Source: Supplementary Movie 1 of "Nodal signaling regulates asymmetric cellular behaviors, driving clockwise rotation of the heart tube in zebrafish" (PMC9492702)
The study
The authors film the heart primordia of living, tricaine-immobilised zebrafish embryos at the stage when the heart tube forms. They follow single myocardial cells and tissue shape, and test what left-sided Nodal signalling does in this process.

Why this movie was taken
It is part of the basic description of an otherwise untreated transgenic embryo, Tg(myl7:EGFP-CAAX)ncv536Tg. Membrane-targeted GFP (shown in grey) labels myocardial cells only. Volume-rendered confocal stacks (2 µm z-steps, 30–50 slices), dorsal view, anterior to the top. The two panels show the same recording. Coloured dots, in both panels, are tracking marks on individual myocardial cells; dot colours are not stated to report anything. In the right panel, groups of cells of the left primordium are also overlaid with colour. At the start the primordia form the cardiac disc. Recording starts at 20 hours post-fertilization; one frame per 10 min; the clock (h:min, upper right) runs from 00:00 to 08:50. No scale bar in the frames.

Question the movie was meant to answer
How do the positions and arrangement of the tracked cells, and the shape of the tissue they form, change over this period, if at all?

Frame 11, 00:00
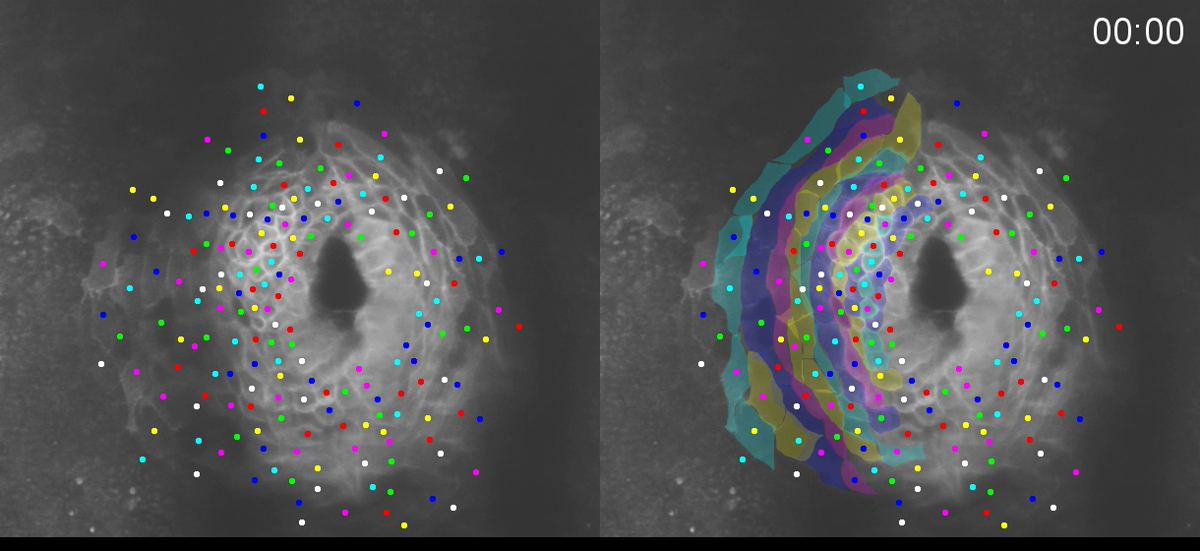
The heart is still a flat cardiac disc: the left and right myocardial primordia have met at the midline and form a ring around a central opening, the future lumen. Membrane GFP driven by myl7 outlines the myocardium only, so endocardial cells, which from other work lie within and beneath this ring, are invisible.

Cells close to the opening are small and tightly packed, with bright polygonal or rounded borders, as expected of a cohesive epithelium. Farther out on the right, cells are stretched along the circumference. The left margin is dimmer and looser, and some cells there extend protrusions. That dimness may mean recent myl7 activation, or simply greater depth.

In other studies, inner cells mostly become ventricle and peripheral cells atrium, and the disc becomes a tube by asymmetric migration, tilting and rotation, displaced to the left. Left-sided Nodal biases this process; here it is unperturbed, giving the reference behaviour.

The overlaid left cells start as nested arcs, stacked from the lumen to the outer edge. Tracking will show whether these arcs keep their neighbours and order, or whether cells intercalate and converge as the tissue reshapes. One frame cannot yet reveal movement.

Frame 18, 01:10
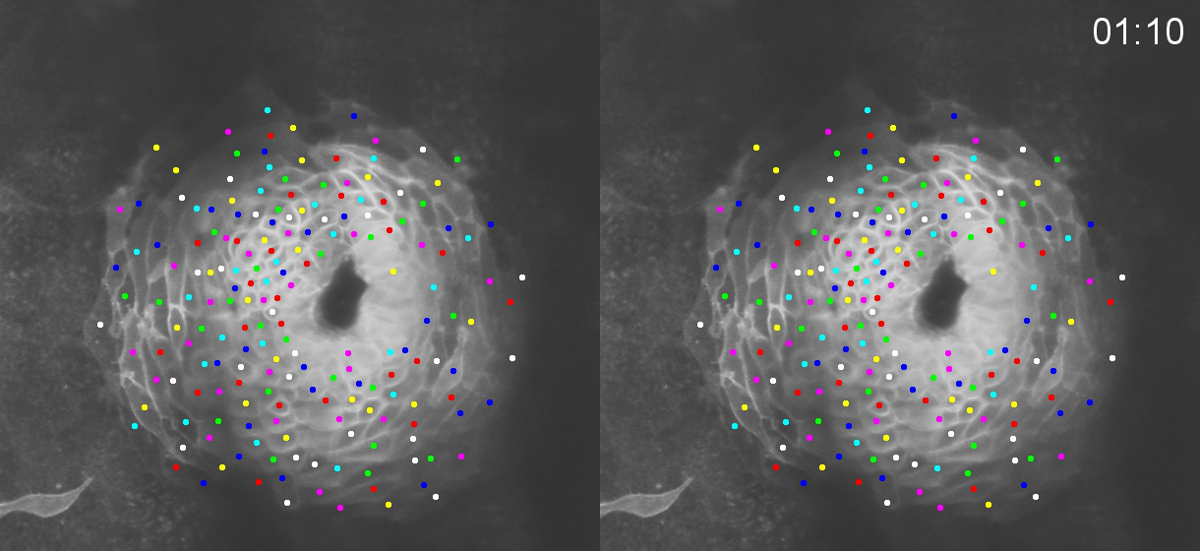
The cardiac disc is compacting around its lumen while its cells largely keep their places. Tracked cells at the anterior and posterior margins have both moved toward the opening, whose area has roughly halved, mainly by shortening along the anterior-posterior axis. Lateral cells shift anteriorly on both sides, farthest at the left edge, whereas cells beside the lumen barely move. This uneven shear could be the start of the known disc rotation, but a clear turn is not yet visible.

When last overlaid, at 01:00, the left arcs were slightly shorter but still nested in the same order. The left sheet has contracted by about a tenth along the circumference without lengthening from margin to lumen, so convergence comes first and cells travel coherently, with no obvious mixing between arcs.

The left margin now shows sharp membranes around cells elongated along the circumference, so the tissue there is a connected epithelium. Rising myl7 reporter or tissue moving into better view would both explain the clearer outlines.

Isolated elongated cells appear outside the disc in changing positions, and one touches the left margin before moving away at 01:10. They may be wandering macrophages, but nothing in this movie identifies them.

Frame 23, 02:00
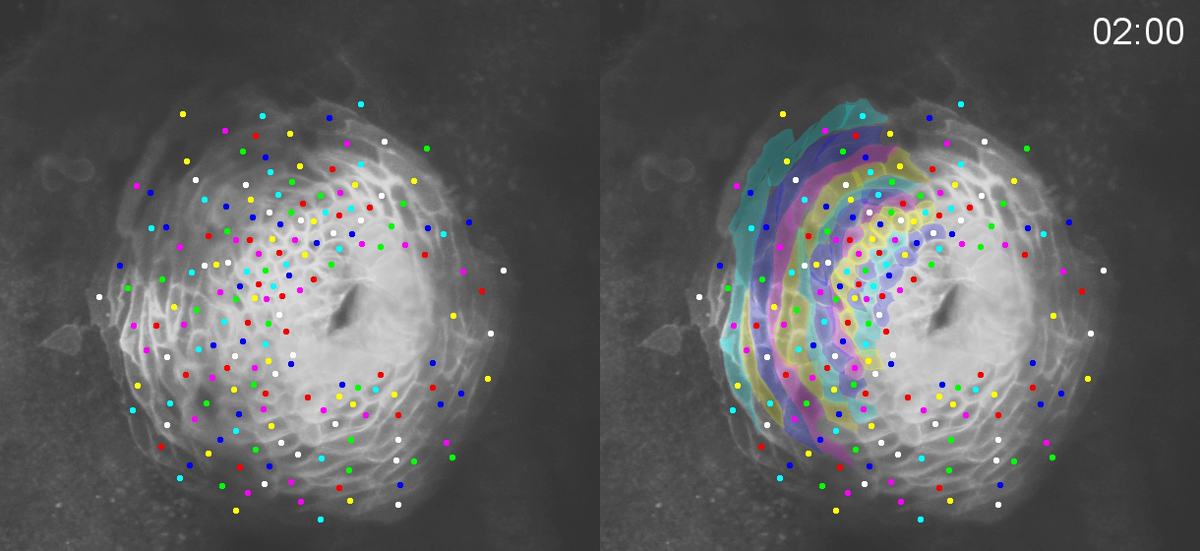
The cardiac disc is closing down around its lumen and beginning an uneven turn. The opening shrinks steadily from a broad oval to a narrow slit. Cells of the right margin travel inward and anteriorly, and those of the anterior right toward the left, so the disc narrows mostly from the right. Several marked cells to the right and posterior of the lumen drop out, which could be an early sign that this part is going out of view, or simply of blurred, crowded outlines there.

Posterior cells shift leftward while left-edge cells climb anteriorly, some also bending toward the midline. Together these make a clockwise sweep, stronger evidence for the known disc rotation than before. The anterior right does not follow that circle, so this is rotation combined with convergence rather than a rigid spin. Cells just left of the lumen again barely move.

The left arcs remain nested in order, with elongated outer cells and rounded inner ones, and keep shortening around the circumference without stretching from margin to lumen. The slit could reflect lumen-edge cells drawing together, perhaps through actomyosin tension, or tilting of the disc that hides the opening; a projected view cannot separate these.

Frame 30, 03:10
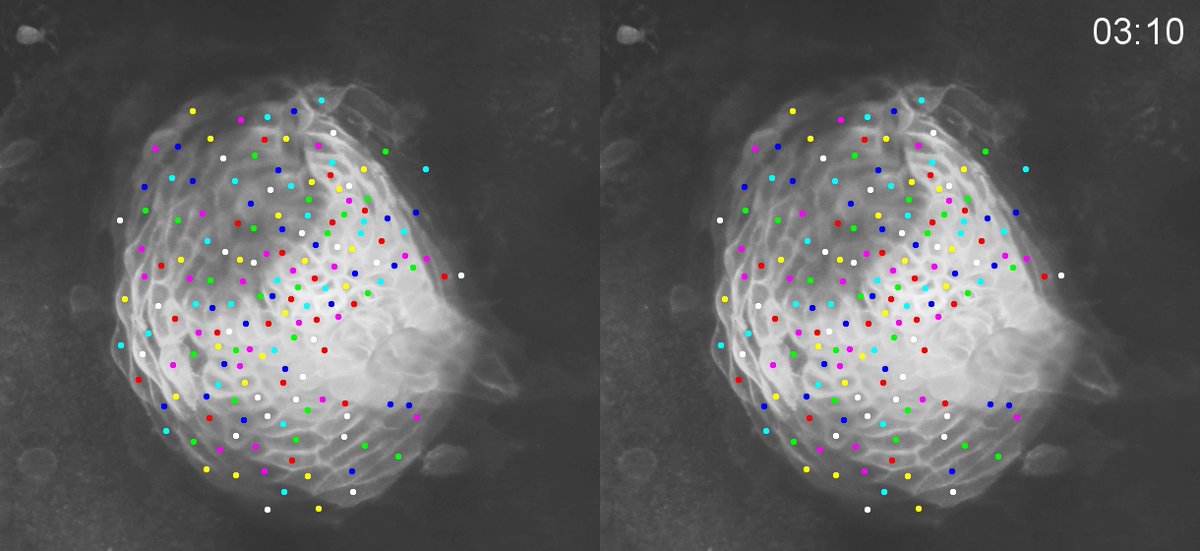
The disc is no longer flat: it is probably folding into a lopsided cone whose apex, the tissue around the lumen, tilts to the right and posteriorly. The lumen slit disappears by about 02:20, but a curved fold appears at its site and then moves right and posteriorly, with inner left cells, nearly still before, advancing behind it. Right-margin cells crowd inward. The right edge flattens into an oblique border with a pointed, persistent extension, possibly stretched marginal myocardium. About half of the right-posterior marks still followed at 02:00 drop out, as expected if this side is rolling underneath. In other studies the apex tilts to the right and the right side involutes, so the left becomes the tube's dorsal surface and the right its ventral one (PMC8230053). This favours tilting and folding over lumen-edge constriction alone.

The clockwise turn speeds up: left-edge cells climb, posterior cells sweep leftward and anterior-left cells move rightward, about 11 degrees on average. Only the anterior-right edge still moves leftward against it. At 03:00 the left arcs keep their nested order, but the left sheet has lengthened by roughly a quarter from margin to inner end while shortening around the circumference. Convergence is thus now joined by extension, through cell reshaping, limited local intercalation, some unfolding of slope in this projected view, or a mix.

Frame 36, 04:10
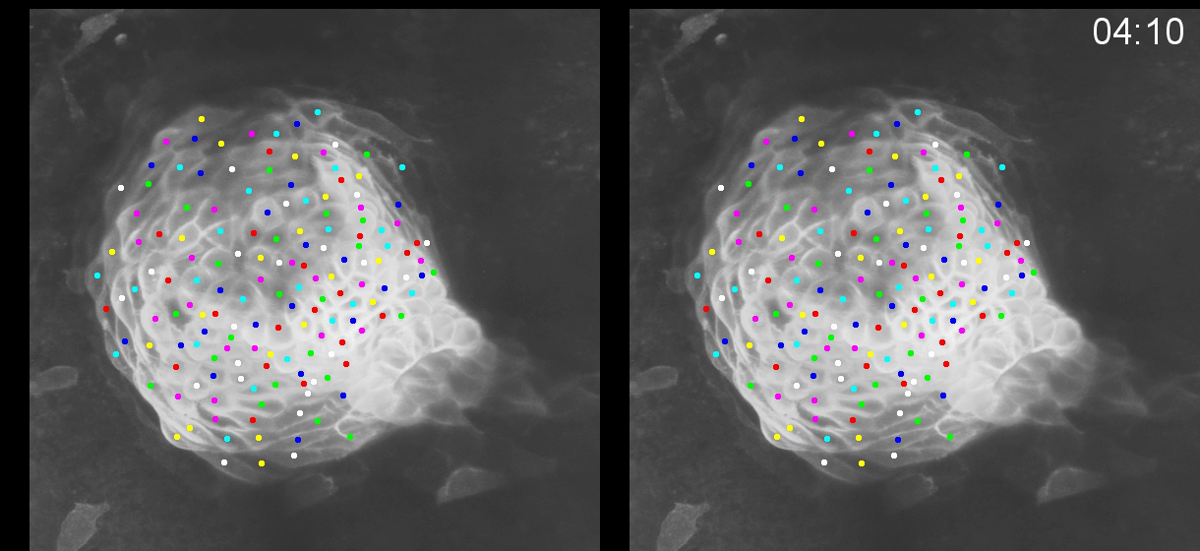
The folded disc is turning further, by about another 11 degrees, and drawing out into a short tube rudiment, with its two ends moving apart. Left-margin cells climb anteriorly and outward and posterior cells sweep left and anteriorly, while inner left cells slide rightward and posteriorly. Anterior-left cells continue in this clockwise turn; the outermost anterior-right marginal cells still move inward. Because the recording was recentred, these are relative motions and do not measure the heart's leftward displacement.

At the right-posterior border, where inner cells are heading, rounded, brightly outlined cells emerge from about 03:30 as a growing bulge. This is probably the tilting cone's ventricular, future arterial end. The last marked cells on the posterior right drop out just below it, consistent with continued rolling under, although lost tracking is not proof.

The distance between marked cells at the left margin and next to the bulge grows by about a sixth. At 04:00 the left arcs remain broadly nested, fanning from the outer left toward the bulge, with irregular inner borders. Opposed movement of their two ends suggests shear and stretching of a cohesive sheet, perhaps with limited neighbour exchange.

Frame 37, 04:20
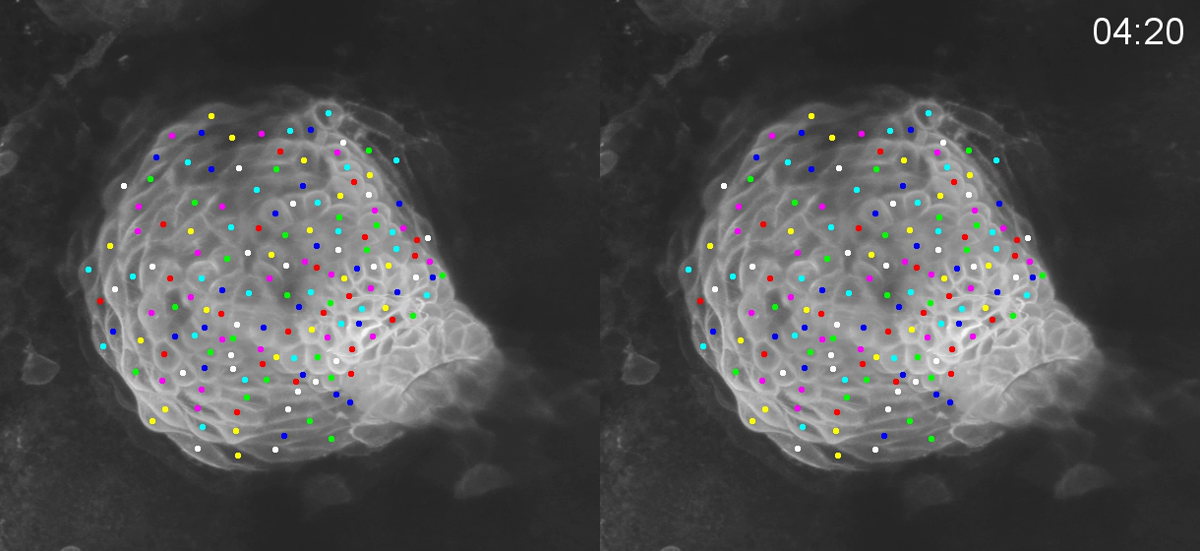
The folded heart rudiment keeps turning clockwise and lengthening along the oblique axis between the left-anterior margin and the bulge, in an unusually large step. Posterior outer cells sweep leftward and anteriorly most strongly, left-edge cells climb and move outward, and inner cells near the bulge advance toward it. Marked cells at the left margin and beside the bulge separate by nearly a tenth within this one interval.

The acquisition was reset here (shifted field, sharper membranes), so some of the step may come from changed viewing or a longer pause. Most of the apparent rightward movement of anterior cells is the shift of the field: relative to the rest of the heart they move little. The direction of the posterior and left-edge movement continues that of the previous hour, so the same deformation is going on. Because posterior cells move much more than anterior ones, the tissue is deforming as well as turning.

The bulge now resolves into a cohesive sheet of polygonal cells, supporting a tube end rather than loose cells. Left and posterior tracked cells largely keep their neighbours, so collective shear, probably with cell reshaping, still explains the movement better than wholesale mixing.

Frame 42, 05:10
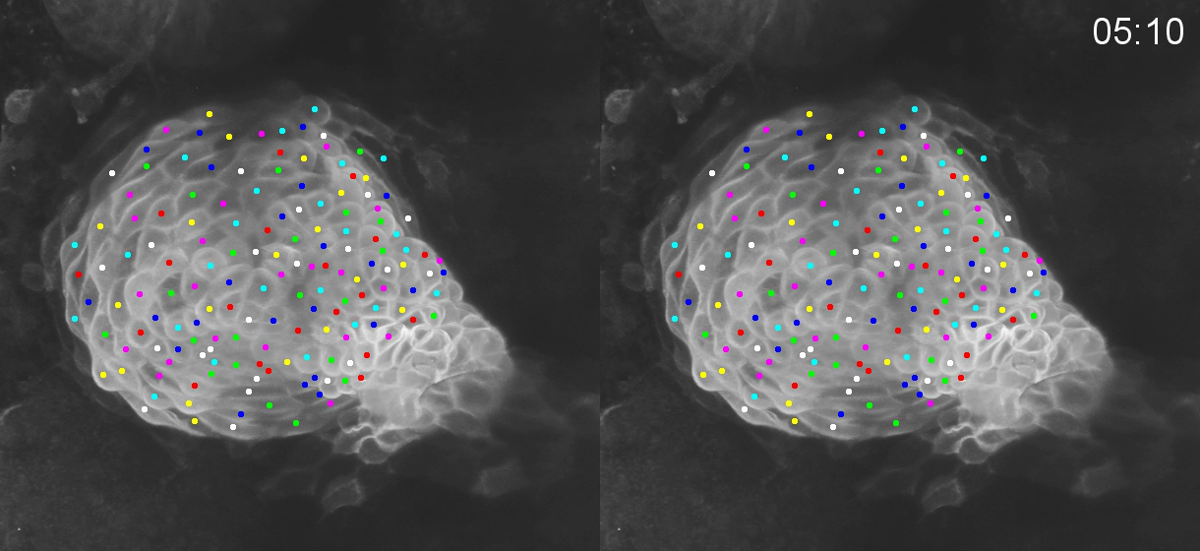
The heart rudiment is now lengthening more than it is turning as a whole. Posterior outer cells still sweep left and anteriorly, the fastest movement here, and left-edge cells climb and spread outward. Inner cells beside the bulge advance toward it, sliding opposite to the posterior cells next to them. The tissue therefore shortens from anterior to posterior while its left margin and bulge move apart, by about 15%: shear plus convergence and extension, probably by cell reshaping with some neighbour exchange.

Anterior cells barely move, and anterior-right ones shift slightly leftward, so the remaining turn of about 4 degrees comes mainly from the posterior and left sides rather than from the whole ring spinning.

The bulge gains brightly outlined cells along its posterior base, consistent with a growing arterial end, though a changing tilt could also expose them. At 05:00 the left arcs form a fan, stretched at the outer left and packed with rounded cells further in. Their broad order persists, arguing against wholesale mixing.

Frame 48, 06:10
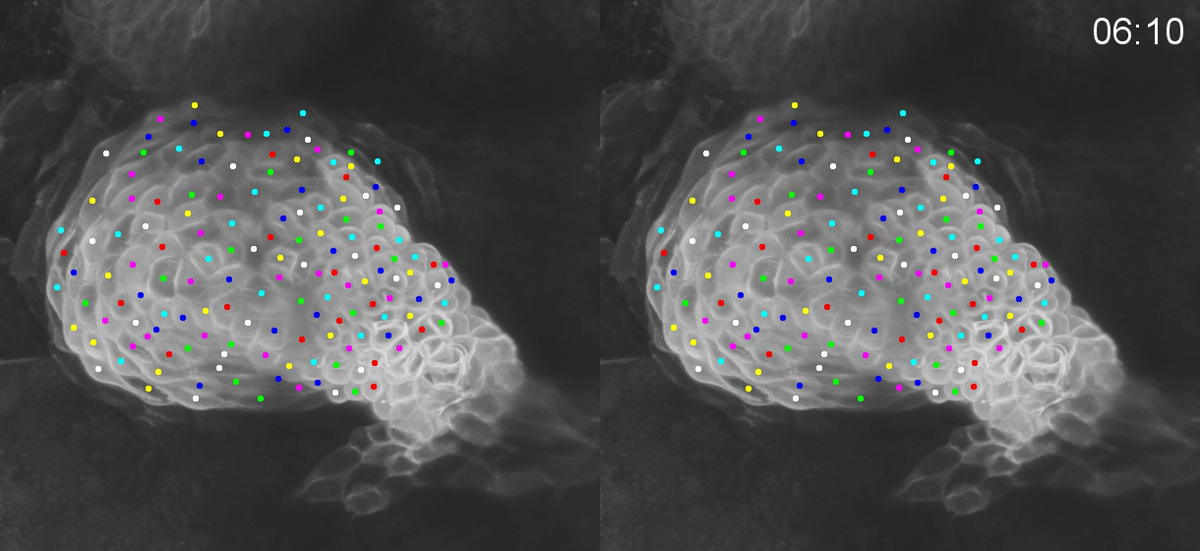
The heart rudiment keeps lengthening toward a tube by convergence and extension, without a fresh burst of turning. Posterior outer cells sweep left and anteriorly, fastest at the left-posterior corner, and left-edge cells follow up and outward. Inner central cells barely move, and those beside the bulge edge into it. Marked cells at the left margin and bulge thus separate by roughly a tenth, while the tissue shortens slightly from anterior to posterior.

Where the posterior sweep slides past the inner cells, several closely spaced tracks disappear. Some cells there may be covered or rolling under, though lost tracking could also explain it. At 06:00 the left arcs still fan in their original order with jagged edges, consistent with limited local exchange.

Beyond the bulge's posterior base, thinly outlined cells now form a connected patch where few were visible. They may be late-differentiating cells switching on myl7 at the future arterial end, as known from other work, or existing myocardium exposed by tilting.

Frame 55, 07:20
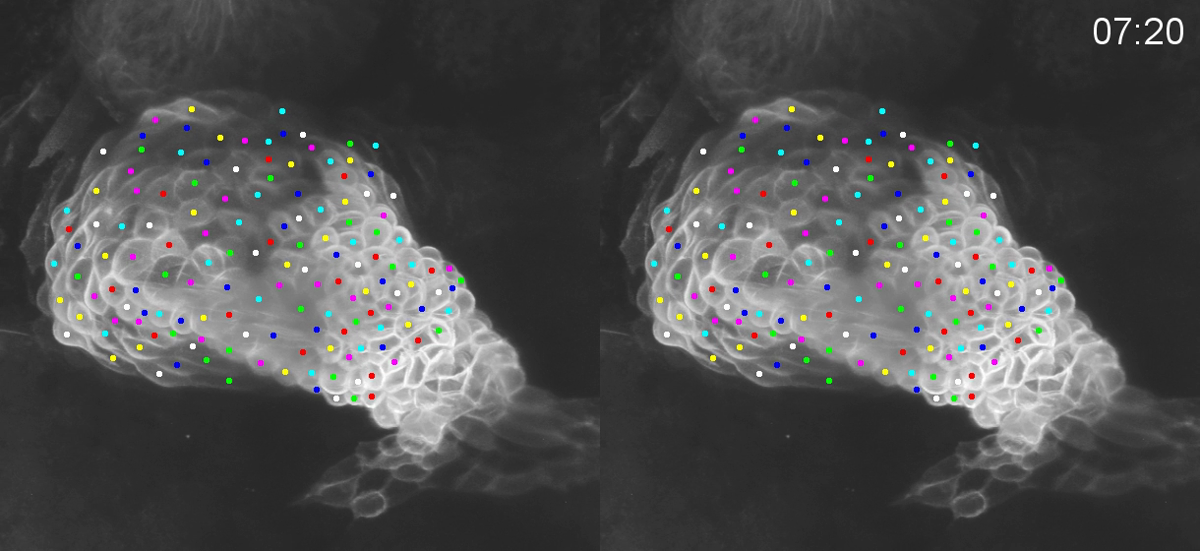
The heart rudiment is tapering into a cone, broad at the left (probable future venous end) and narrow at the arterial bulge, while its lengthening nearly ends. Posterior outer cells still sweep left and anteriorly, rounding the left-posterior corner. Cells further up the left edge climb but now turn slightly inward, so the rim has nearly stopped widening. Marked cells at the left margin and bulge separate by only about 2%. Just inside the sweep, posterior inner cells shift posteriorly and two posterior-margin tracks vanish, suggesting that outer cells slip past or roll beneath them.

Bulge-base cells edge posteriorly while anterior-right marginal cells move anteriorly, against a rigid clockwise turn, and central cells are nearly still. At 07:00 the left arcs remain broadly ordered from left margin to bulge, again indicating a cohesive sheet with at most local exchange.

The large rounded central outlines sharpen abruptly at 06:20, so they probably reflect an imaging change rather than cell swelling. The thin patch beyond the bulge keeps growing: its labelled area rises by about a third, most on the side away from the left margin, as elongated cells become visible. Late myl7 activation would fit; in other work a sheath of late-differentiating progenitors is continuous with the arterial pole (PMC5962599). Cells moving or tilting into view remain possible.

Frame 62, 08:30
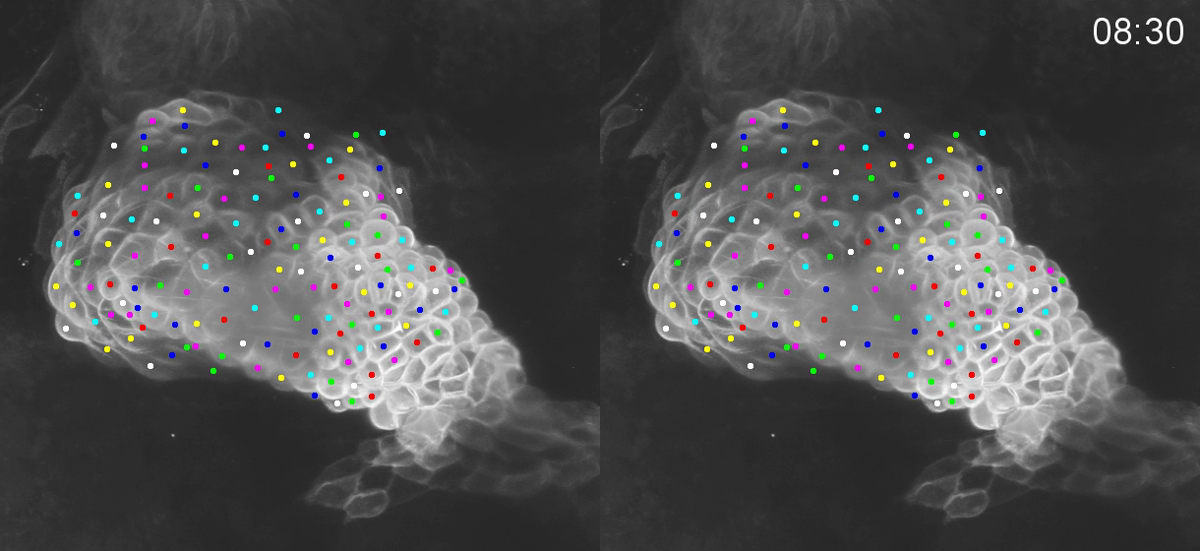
The heart cone is no longer lengthening, and remodelling is now concentrated at its broad left end. Marked cells at the left margin and beside the bulge stay the same distance apart and bulge cells hardly move. Left-edge cells still climb, bending inward as they go anteriorly, while posterior outer cells move left and anteriorly. The probable venous rim is thus rounding and narrowing, rather than the whole heart rotating.

Posterior inner cells drift the other way, posteriorly. One outer tracked cell slides leftward past an inner one until their marks nearly overlap, closer than a cell's width, and two nearby tracks end. This favours the outer layer passing beneath the inner one as the wall rolls under, over intercalation within one sheet, although a projection cannot prove depth.

At 08:00 the left arcs remain ordered, the inner ones lying across the tube near the bulge. The disc's lumen-to-margin order has therefore largely become order along the tube, with local irregularity.

The patch beyond the bulge gains about another third in labelled area, mainly as elongated cells on its far side brighten and become outlined. That fits cells switching on myl7 at the future arterial end, though tissue coming into better view could look the same.

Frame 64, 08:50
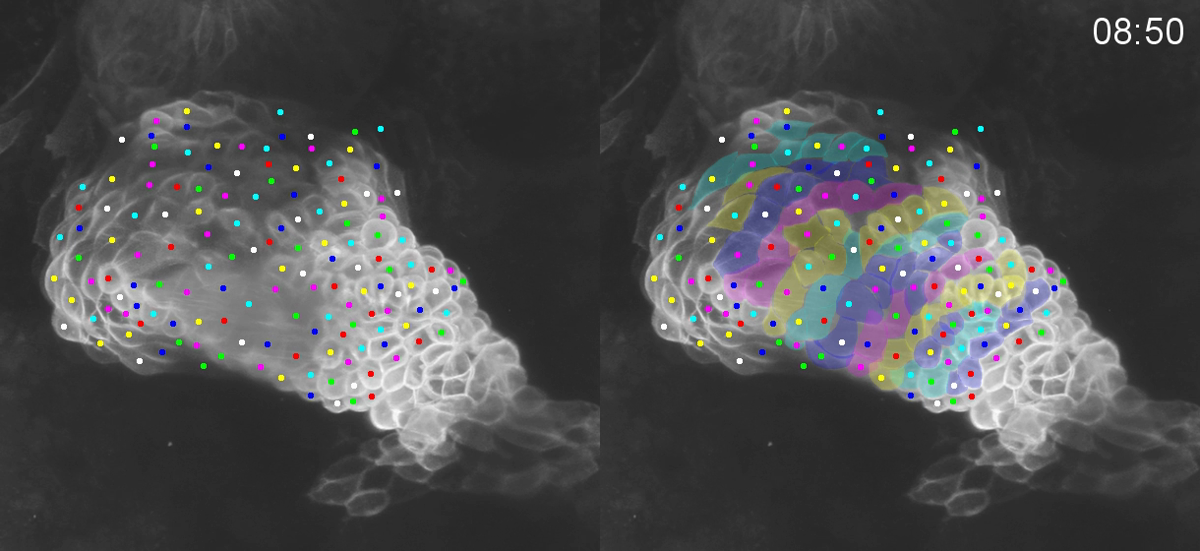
The heart has settled into a leftward-facing cone, with movement continuing mainly around its broad left end. Left-edge cells still climb, anterior-left cells curve inward, and posterior outer cells slide left and anteriorly, while bulge cells hardly move. The probable venous rim thus keeps reshaping by shear without further elongation of the heart. The outer cell that nearly overlapped an inner neighbour at 08:30 has moved on leftward and their marks have separated, which fits passage at different depths, though intercalation remains possible.

The left primordium's original arcs now form ordered, oblique bands across the cone, broad cells toward the left and small rounded ones near the bulge. Lumen-to-margin order has become order along the tube. However, near the centre a cell of one band pushes between two parts of its neighbour, and several bands are jagged. At least a fifth of neighbouring pairs of left marks present at 01:00 are no longer neighbours, even after allowing for stretching of the cells, and some now lie more than two cell spacings apart. Local neighbour exchange has therefore probably contributed to convergence and extension, alongside changes in cell shape. The movie alone cannot show what forces drove this or Nodal's role.

